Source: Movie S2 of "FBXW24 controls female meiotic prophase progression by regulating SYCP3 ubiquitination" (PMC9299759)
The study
The authors study FBXW24, a mouse F-box and WD-40 domain protein found mainly in ovaries and oocytes, and ask how it relates to SYCP3, a component of the synaptonemal complex, in female meiosis.

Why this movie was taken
Cultured Sf9 insect cells were made to express mouse proteins with baculovirus. SYCP3-TagRFP (red) virus was added first; at about day 1.5, at a medium level of expression, FBXW24-EGFP (green) virus was added to one group and not to the other. Columns, left to right: transmitted light, red, green. The rows appear to be SYCP3 alone (top) and SYCP3 plus FBXW24 (bottom), judged from the green channel; no labels are readable. Red and green brightness report the amount of each tagged protein. Frame interval, total duration and scale are not given for the movie.

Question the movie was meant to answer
How do the level and distribution of SYCP3 in the cell behave over time with and without added FBXW24?

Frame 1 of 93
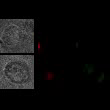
These Sf9 insect cells serve as a living test tube: they are not in meiosis, so two mouse meiotic proteins can be paired without the rest of the oocyte's chromosome machinery. In meiotic cells, SYCP3 builds the chromosome axes and lateral elements of the synaptonemal complex; in other cultured cells it can self-assemble into fibres or aggregates. F-box proteins typically join SKP1 and CUL1 in a ubiquitin ligase, with WD40 repeats binding the substrate. FBXW24 might therefore mark SYCP3 for proteasomal destruction, although it could also relocate or stabilise it. Baculovirus keeps synthesising both proteins, so SYCP3-TagRFP reports the balance of production and loss, and competition between viruses could also lower it.

At the start, SYCP3 is scarce and local in both cells. In the SYCP3-only row it forms a small, intense focus at the cell's margin, possibly belonging to a neighbour; a very faint match in the EGFP channel is probably bleed-through or autofluorescence. In the co-expressing row, a dimmer SYCP3 patch lies inside the rounded cell, while FBXW24-EGFP is just detectable as faint patches in the interior and near the edge, suggesting its expression is only beginning. Nuclear placement cannot be judged without a DNA marker.

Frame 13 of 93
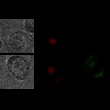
Both cells are still building up SYCP3, and FBXW24 has not yet produced any visible loss. In the SYCP3-only row, the bright marginal focus vanishes abruptly as the cells shift. It therefore probably belonged to a neighbour, as suspected, and its disappearance should not be read as degradation. The central cell starts almost without signal, then gains a faint internal SYCP3 focus that strengthens steadily, as expected if synthesis outpaces loss and SYCP3 gathers in one place, perhaps by self-assembly. By now it holds roughly as much displayed SYCP3 as the co-expressing cell, so the two can be compared from a similar level.

In the co-expressing cell, FBXW24-EGFP becomes clearer as several internal patches and a brighter crescent at the cell edge. The main SYCP3 focus persists, slightly stronger, and a second, weak SYCP3 patch emerges near the FBXW24 crescent. SYCP3 focus and patch are displaced from the FBXW24 central patch and crescent by the same distance in the same direction, and the SYCP3 patch falls beyond the cell's outline. The panels are therefore probably misaligned, and the two proteins may occupy the same sites, which does not show binding. If FBXW24 does target SYCP3, too little may have accumulated or engaged it yet to outweigh continuing synthesis.

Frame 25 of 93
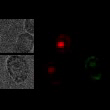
The two cells now diverge: SYCP3 climbs about fivefold in the SYCP3-only cell but by only about a third where FBXW24 is present. In the SYCP3-only cell, the focus travels with the cell as it shifts against its neighbour and brightens steadily, while a fainter arc of SYCP3 appears around one side midway through the interval and strengthens. Ongoing viral synthesis probably feeds both a dense assembly and a more dispersed pool, although light spreading from the bright focus may add to the halo.

In the co-expressing cell, the SYCP3 focus strengthens modestly and unevenly, and the edge patch remains weak, so production still slightly exceeds loss. A slower net gain would fit FBXW24-driven turnover. But FBXW24-EGFP itself rises only slightly; its interior signal mainly resolves into a central patch with a partial rim, and the edge crescent persists. Slower SYCP3 synthesis, from viral competition or cell-to-cell variation, could equally produce the lag.

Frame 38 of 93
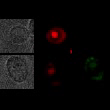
The SYCP3-only cell keeps accumulating SYCP3, about doubling its displayed signal, and the protein now extends well beyond its dense focus. The partial arc closes into a complete ring that roughly follows the outline of the rounded cell as it moves, so it is more likely a dispersed or peripheral pool than scattered light. The focus stays at or near maximum brightness, where display saturation could hide further growth. Perhaps synthesis is outpacing incorporation into the assembly. A small SYCP3 spot at the margin probably belongs to a neighbour.

The co-expressing cell is also gaining SYCP3, by about 70%: its main focus brightens clearly though it stays much dimmer than the other cell's, a weak extension appears beside it, and the edge patch more than doubles. FBXW24-EGFP rises about 60% over the same interval, in the interior, along the partial rim and in the crescent. More FBXW24 therefore comes with more SYCP3, not less. Turnover could still be slowing the gain, but low expression of both viruses in this cell would look the same.

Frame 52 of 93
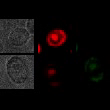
The SYCP3-only cell is now filling its outer pool. Its ring brightens steadily and by this frame approaches the focus in places, while the focus broadens slightly, its true gain probably hidden by saturation. A darker zone still separates the two, which argues against light spreading from the focus. SYCP3 probably occupies a cytoplasmic or peripheral shell plus a separate inner assembly, perhaps inside the enlarged nucleus typical of baculovirus infection, though no DNA marker tests this. An intense SYCP3 signal appearing at the margin probably belongs to a neighbour. It has a faint EGFP-channel match, whereas the equally bright central focus has none, so simple bleed-through is a poor explanation and autofluorescence is at least as likely.

The co-expressing cell gains SYCP3 more slowly, about 15% overall: the main focus rises only slightly, while the edge patch strengthens by more than half. FBXW24-EGFP also edges up, mainly in its central patch, as its upper rim fades a little. Turnover could be holding the gain down, but so could low expression of both proteins. Their matching offset persists as the cell changes shape, strengthening the case for misaligned channels and shared locations.

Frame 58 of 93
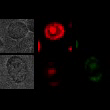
The SYCP3-only cell is still making SYCP3 faster than it loses it, with most of the visible gain in the outer shell. The ring thickens and brightens until much of it nears the focus, and some signal now fills the gap on one side. The focus grows only slightly, though saturation may hide more. The whole pattern moves with the cell as it shifts against its neighbours, so both pools stay inside it, and the remaining dark zone suggests that something, perhaps a compartment boundary, still keeps them apart.

The strong marginal SYCP3 signal disappears and returns together with its EGFP-channel match. This fits a neighbour moving in and out of view rather than SYCP3 turnover; shared motion cannot separate bleed-through from autofluorescence. Another neighbour, further round the margin, begins to show SYCP3.

The co-expressing cell changes its outline somewhat while its SYCP3 focus and edge patch each gain a little more, about 13% overall. FBXW24-EGFP barely changes in total: its rim fades slightly as the crescent strengthens. The widening contrast comes from slower accumulation in this cell, not from visible SYCP3 clearance, and weak SYCP3 synthesis remains possible.

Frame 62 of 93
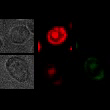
Both cells change position between one recorded image and the next. Only one new time point separates this frame from the last, so it says more about where the proteins sit than how much there is. The SYCP3-only cell rounds up and shifts against its neighbours, carrying the shell and inner focus with it. SYCP3 now fills the formerly weak side of the shell more evenly, but the cell may have rotated or changed focal plane, so this is redistribution at least as plausibly as new protein. The dark zone persists and surrounds the focus more completely, supporting two separate pools.

The co-expressing cell elongates obliquely, and the FBXW24 crescent and SYCP3 edge patch swing together with its moving end. Their separation keeps the same size and direction despite the swing. A real gap inside the cell should have turned with it, so misaligned panels and a shared pocket of peripheral cytoplasm are more likely, though this does not show binding. The main SYCP3 focus is unchanged over this step, with no clearance, and FBXW24 does not rise.

The neighbour's EGFP-channel match dims while its SYCP3 signal stays strong. The central cell's lack of any match also counts against simple bleed-through, although saturation could mask a parallel SYCP3 drop.

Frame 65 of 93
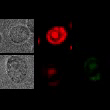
The co-expressing cell swings back from its oblique stretch to a more upright, rounded shape. Its FBXW24 crescent and SYCP3 edge patch move with that end, again in parallel. This second shared displacement strengthens the idea that both proteins occupy one pocket of peripheral cytoplasm, though co-transport does not show binding. The SYCP3 focus flattens slightly but is not cleared, the edge patch brightens, and FBXW24 is level or marginally weaker. A change of focus or cell shape could explain such small differences over one new time point, so they are not evidence of turnover. The transmitted light brightens abruptly here, but SYCP3 in both cells shows no matching jump, so that change does not account for the contrast between them.

The SYCP3-only cell barely moves. Its shell looks slightly thicker and the dark zone narrower, consistent with continuing SYCP3 accumulation, but a focal change could do the same.

The neighbour's SYCP3 signal shifts and shrinks while its EGFP-channel match almost vanishes. It is probably leaving the view, which would lower both signals whatever their source.

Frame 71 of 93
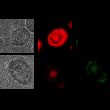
The SYCP3-only cell keeps its shell-and-core arrangement as it shifts against its neighbours. Its shell looks brighter and more even, and the inner focus softer with no clear gain, so the two are now nearly equal. Newly made SYCP3 may be going mainly into the outer pool, but a tilt or focal change could also blur the core, and saturation still limits comparison.

The co-expressing cell stretches obliquely again, carrying the FBXW24 crescent and SYCP3 edge patch away together, further evidence of a shared pocket. Its SYCP3 focus rounds up within a faint halo and brightens by about 15%, and FBXW24 rises by a similar fraction, mostly in a weak ring and central patch. SYCP3 is therefore still accumulating here, slowly, alongside more FBXW24. The FBXW24 ring and patch resemble the SYCP3 pattern in the other cell, so infected-cell compartments probably shape both proteins' distribution.

A neighbour in the SYCP3-only row, on the side away from the one with the EGFP-channel match, roughly doubles its visible SYCP3. It may be accumulating the protein too, or moving further into view.

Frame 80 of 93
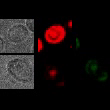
The SYCP3-only cell is still loading SYCP3, and the gap between its two pools is filling. The dark zone is still distinct early in the interval, then fills in as the cell shifts. By this frame the core merges with the shell on one side, leaving only a partial dark arc. Continued synthesis probably adds SYCP3 throughout the cell, but tilt, out-of-focus light from a thicker shell and saturation could also hide the gap, so this does not show that a compartment boundary has broken down.

The co-expressing cell swings from its oblique stretch to more upright and back to oblique, and keeps accumulating both proteins. Its SYCP3 focus brightens steadily, by more than a tenth, while the edge patch stays about level. FBXW24 rises by about a fifth, in its central patch, partial ring and crescent. Slow gain without clearance fits partial turnover or weak SYCP3 synthesis, but not a settled balance between production and loss.

One neighbour's SYCP3 vanishes and returns, with its EGFP-channel match clearly back only when most of its signal is in view. The central cell looks equally saturated yet has no match, so autofluorescence is at least as likely as bleed-through unless the neighbour holds far more SYCP3.

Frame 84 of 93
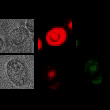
The SYCP3-only cell still keeps its inner SYCP3 assembly apart from the outer pool. The gap becomes shallower as the cell shifts, then deepens again around much of a compact, rounded core while the shell stays broad and bright. A change that reverses this quickly is more likely cell tilt or focus than pools mixing and separating. A lasting barrier, perhaps the nuclear envelope, or exclusion around a self-assembled core could maintain the gap. Total SYCP3 does not clearly rise, although saturation could hide a gain.

The co-expressing cell swings from its oblique stretch to an upright oval, and the FBXW24 crescent and SYCP3 edge patch move with its lower end, again suggesting a shared pocket rather than proving binding. The patch spreads and dims slightly at its brightest point and the crescent weakens with it, so focus or shape change explains this at least as well as degradation. The main SYCP3 focus gains a little more, and FBXW24 rises briefly, then dips with the change of shape.

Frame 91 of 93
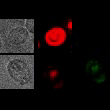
The SYCP3-only cell ends the interval still packed with SYCP3, with no visible sign that it can limit the protein. Its shell and core stay near display maximum, and the dark zone shrinks to a partial arc in the last step as the cell shifts. The gap has closed and reopened before, so tilt or focus explains this better than a lost barrier, although continued synthesis may be filling it.

The co-expressing cell keeps its compact SYCP3 focus, which has brightened slowly rather than cleared, and now holds about five times the displayed SYCP3 it had at the start. FBXW24 recovers and rises again, to about four times its starting level, and its crescent swings sideways with the SYCP3 edge patch, again as passengers in one pocket. Total SYCP3 remains at least eight times lower than in the other cell, although the two were about equal early on. Slower accumulation beside FBXW24 fits partial turnover, but one cell per condition cannot exclude weak SYCP3 expression.

One neighbour's SYCP3 and EGFP-channel match shrink together as it moves out of view. Another neighbour has brightened to display maximum with no match, which further weakens bleed-through.

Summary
Baculovirus makes these non-meiotic Sf9 cells synthesise mouse SYCP3, so its level reports production against loss. No interval is given; the 93 frames hold 33 separate images, mostly shown about three times each, so pauses between steps are not cell behaviour. Without FBXW24, the central cell starts almost free of SYCP3, gains an inner focus by frame 13, and adds an arc by 25 that closes into a peripheral shell by 38. The shell brightens through frames 52–71 until it rivals the core. By frame 91 most of the cell is near display maximum, so later gains may be hidden.

The co-expressing cell already holds a small SYCP3 focus and faint FBXW24 at frame 1. Its SYCP3 then rises slowly throughout, about fivefold in displayed signal by frame 91, in the focus and a weaker edge patch; there is no clearance and no lasting plateau. FBXW24 rises about fourfold, nearly flat around frames 52–65, then climbing again. F-box proteins commonly direct ubiquitination, so turnover that slows the gain is a reasonable but untested explanation. Both cells keep shifting and changing shape, carrying their protein pools with them.

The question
Partly answered. Without FBXW24, SYCP3 accumulates strongly and spreads from a focus (frame 13) to a shell plus core (38, 62, 71) and nearly the whole cell (91). With FBXW24, it stays mostly focal and accumulates much more slowly. The two cells hold similar displayed SYCP3 at frame 13; the SYCP3-only cell then has about three times more at 25, four at 38 and at least eight at 71 and 91, where saturation makes this a minimum. The movie shows slower accumulation associated with FBXW24, not a fall in existing SYCP3. It cannot separate degradation from reduced synthesis, viral competition or cell-to-cell variation: there is one central cell per condition, no unrelated EGFP virus control and no proteasome block, and the row identities are inferred. Selection is a further concern. In one study, Sf9 cells became largely resistant to a second baculovirus by 16 hours after the first (PMC3554712), so cells that accept a late FBXW24 virus may be those poorly infected with the SYCP3 virus.

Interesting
1. SYCP3's core appears before its shell, and a dark zone often separates them. SYCP3 may first fill a nuclear or self-assembled site and then spill into cytoplasm; purified SYCP3 does self-assemble into fibres (PMC4102245). I am fairly confident of the order in this cell, but not of the compartments. DNA and nuclear-envelope markers, unsaturated confocal imaging and FRAP would test this.

2. SYCP3 and FBXW24 rise together in the co-expressing cell, with no fall in SYCP3 as FBXW24 builds up. FBXW24 may only partly offset synthesis, may lack a working insect SKP1–CUL1 partner, or may leave an assembled core untouched. F-box proteins can also ubiquitinate themselves (PMC4675558), which might limit FBXW24. The joint rise is fairly secure; each explanation is a guess. Compare an F-box deletion mutant, with and without proteasome or neddylation inhibitors, and run a cycloheximide chase.

3. FBXW24 and SYCP3 show the same core-and-edge layout, and their edge signals move together (frames 62, 71, 91). Their offset keeps its size and direction while the cell swings, and the SYCP3 edge patch falls outside the cell outline, so the panels are probably misaligned and the proteins share locations. At the edge, SYCP3 gains faster than FBXW24, which argues against it being only EGFP bleed-through. Shared movement is fairly secure; binding is not. Bead-aligned channels, co-immunoprecipitation, FRET and a WD40 mutant would help, with EGFP alone as control.

